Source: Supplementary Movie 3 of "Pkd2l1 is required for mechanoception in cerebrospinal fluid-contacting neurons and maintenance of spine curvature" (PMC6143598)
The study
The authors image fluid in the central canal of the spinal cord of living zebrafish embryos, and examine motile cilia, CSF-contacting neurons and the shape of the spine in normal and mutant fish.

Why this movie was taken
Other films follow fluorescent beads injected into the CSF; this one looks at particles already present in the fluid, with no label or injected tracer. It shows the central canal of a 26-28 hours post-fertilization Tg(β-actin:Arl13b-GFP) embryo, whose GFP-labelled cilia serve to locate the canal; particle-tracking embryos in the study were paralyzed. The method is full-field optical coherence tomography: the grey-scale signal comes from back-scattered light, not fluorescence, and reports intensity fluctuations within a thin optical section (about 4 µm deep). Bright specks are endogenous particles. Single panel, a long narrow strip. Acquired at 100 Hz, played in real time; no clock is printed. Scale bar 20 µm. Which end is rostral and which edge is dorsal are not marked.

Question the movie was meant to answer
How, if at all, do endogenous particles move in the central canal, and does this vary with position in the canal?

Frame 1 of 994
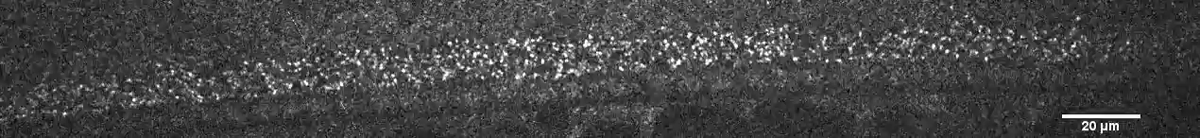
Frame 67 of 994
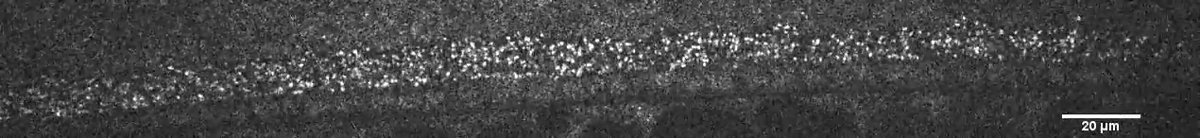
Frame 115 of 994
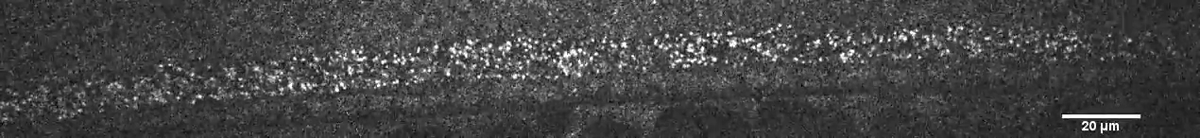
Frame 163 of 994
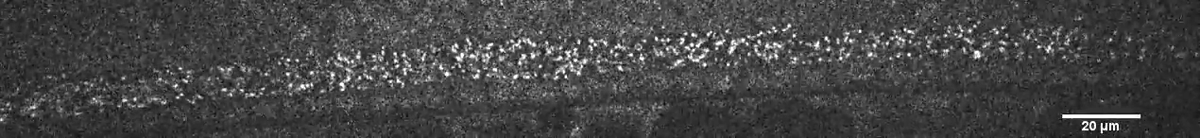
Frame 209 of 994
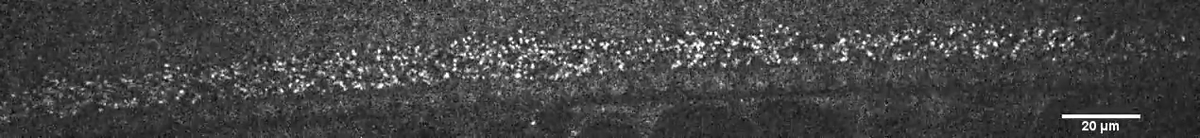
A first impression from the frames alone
Measured diffusion looks too slow for small vesicles in a water-like fluid. The notes give a diffusion coefficient of about 0.5-0.7 µm²/s. By the Stokes-Einstein relation (established) with water-like viscosity near 28 °C, this implies particles of roughly 0.8-1 µm diameter. Exosome-sized vesicles would move several times faster. Inference: the visible scatterers may be large vesicles or aggregates, the CSF may be more viscous than water or contain a loose secreted matrix, or fast small particles may blur out or fail to link. Each alternative changes what this population represents.

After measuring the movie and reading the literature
Visible spinal-fluid specks diffuse slowly, cause unsettled
In one fish embryo the bright specks in the spinal fluid jiggle more slowly than 50-250 nm vesicles would in water; this film cannot tell whether the visible specks are simply larger or the fluid is thicker, though larger specks are somewhat more likely.

What cannot be tested comes first: neither particle size nor fluid viscosity is known independently, no second FF-OCT movie exists, and the natural calibrator fails. Movie 2 beads, nominally 20 nm, move at about 1.1-1.4 µm²/s across the canal, far too slow for single beads in water.

The observation itself holds. Each frame is a standard deviation over several raw frames and specks are dense, so I measured how the spatial correlation peak widens with time, which needs no linking. Diffusion is about 0.65 µm²/s over the whole canal. It is below 1.5 in 18 of 18 whole-canal and 18 of 18 mid-canal blocks, and mid-canal exceeds the upper third in 18 of 18. The lower third is too noisy in blocks. Simulated FF-OCT with known diffusion was recovered from 0.3 to 5 µm²/s, whereas tracking saturated. Window length mattered little, and confined specks do not set the mid-canal value.

The reading is partly right. Mid-canal motion corresponds to about 0.4-0.6 µm in water, not 0.8-1 µm (inference). Simulated 50-250 nm particles in water read faster than every whole-canal and mid-canal block in 6 of 6 runs, one only narrowly (1.55 against 1.48). Particles near 0.4 µm in water matched in 4 of 4 runs, and so did 50-250 nm particles at 2.5 times the viscosity.

I lean towards larger particles because the method selects them: scattering rises steeply with size and fast particles lose contrast. Visible density is a few percent of that counted in rat embryonic CSF. Several results pull the other way. Electron microscopy by the same laboratory gives 50-250 nm; beads above 100 nm did not enter the canal; large or broad simulated populations show too few specks. The brightness trend is partly a measurement effect. Real specks also persist longer than any model I ran, so the model is incomplete, though not by hiding fast motion among visible specks.

The source paper plots directed velocity only and suggests exosomes and lipoproteins without a size test that I could find. The nearest paper, PMC6989091, assumes 5-10 µm²/s; PMC12344991 assumes 2.17 and already mentions raised viscosity. What is left as new is a measured coefficient in one embryo, and a caution: visible FF-OCT specks should not be equated with freely diffusing exosomes.

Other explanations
(1) Fluid 2-3 times more resistive than water, or a loose secreted matrix, with vesicles of 250 nm or less: about 22%. For: 50-250 nm at 2.5x viscosity read 1.01, 1.02, 0.94, 1.30 in 4 of 4 runs, as good a match as larger particles, with visible density 0.12 per µm², nearer the real 0.14; it agrees with EM sizes and with the exclusion of large beads. Against: nothing independent shows raised viscosity; slow beads in Movie 2 exceed what a 3-fold change gives, so aggregation is needed there; mid-canal motion is close to linear in time.

(2) Both together, or sizes underestimated by EM sections or shrinkage: about 15%.

(3) Linking or frame-overlap artefact: under 5%. STICS needs no linking; controls in checks.

(4) Held specks lowering the mean: contributes at most near walls; 22 of 537 long tracks. Displacements are heavy-tailed (excess kurtosis 1.1-1.7 whole canal, 0.4-0.8 mid), so mobility is heterogeneous.

(5) An unseen fast population of small vesicles: not excluded, and expected under the best explanation.

(6) Stirring by cilia: adds to D, so thermal D may be lower than measured and sizes or viscosity larger.

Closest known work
Nearest, opened: PMC6989091 (passages), same laboratory and FF-OCT method. Same: describes FF-OCT-visible vesicles in the canal, 50-250 nm by EM, Brownian motion of beads, diffusion theory. Differs: D is assumed from Stokes-Einstein (about 5-10 µm²/s for nanobeads or lipid vesicles); no measured D of FF-OCT particles found. It states beads above 100 nm stayed in the ventricles. Left as new: a measured coefficient for these specks in one embryo, and that it does not fit 50-250 nm spheres in water.

PMC12344991 (opened, passages): assumes D = 2.17 µm²/s for 150 nm-radius vesicles and 0.7 mPa·s; already suggests that embryonic CSF viscosity or solutes could slow diffusion. Calculated, not measured.

PMC3923048 (opened, passages): rat embryonic CSF, 77 nm, 10^12 per ml, sized by Brownian tracking ex vivo; different species and site.

PMC6089837 (opened, passages): diffuse and aggregated Reissner material in mutants; no relevant diffusion measurement found.

PMC7017332 (opened, passages): review, vesicles 30-150 nm; none found.

PMC11935215 (search result only, not opened): interferometric vesicle tracking and nanorheology in vitro, same size-viscosity problem.

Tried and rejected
Movie 2 beads as viscosity standard: visible specks too slow to be single 20 nm beads. Tracking as main estimate: saturates near 2.6 µm²/s. Brightness-speed trend as proof of size: partly reproduced by equal-size simulation. Amplitude decay: real specks persist longer than every model tried, so it was not used to fit size. Slowing at the lower wall: seen by tracking and whole-length STICS but not in short blocks (medians 1.19 lower, 1.09 mid), so claimed for the upper wall only. The lognormal 100 nm population in water read 0.9-1.3 at short lag, because its tail reaches 0.35-0.6 µm: a mostly exosome-sized population with a rare large tail fits speed but not density. First banded run failed numerically and was redone. Absolute brightness as size: display scaled.

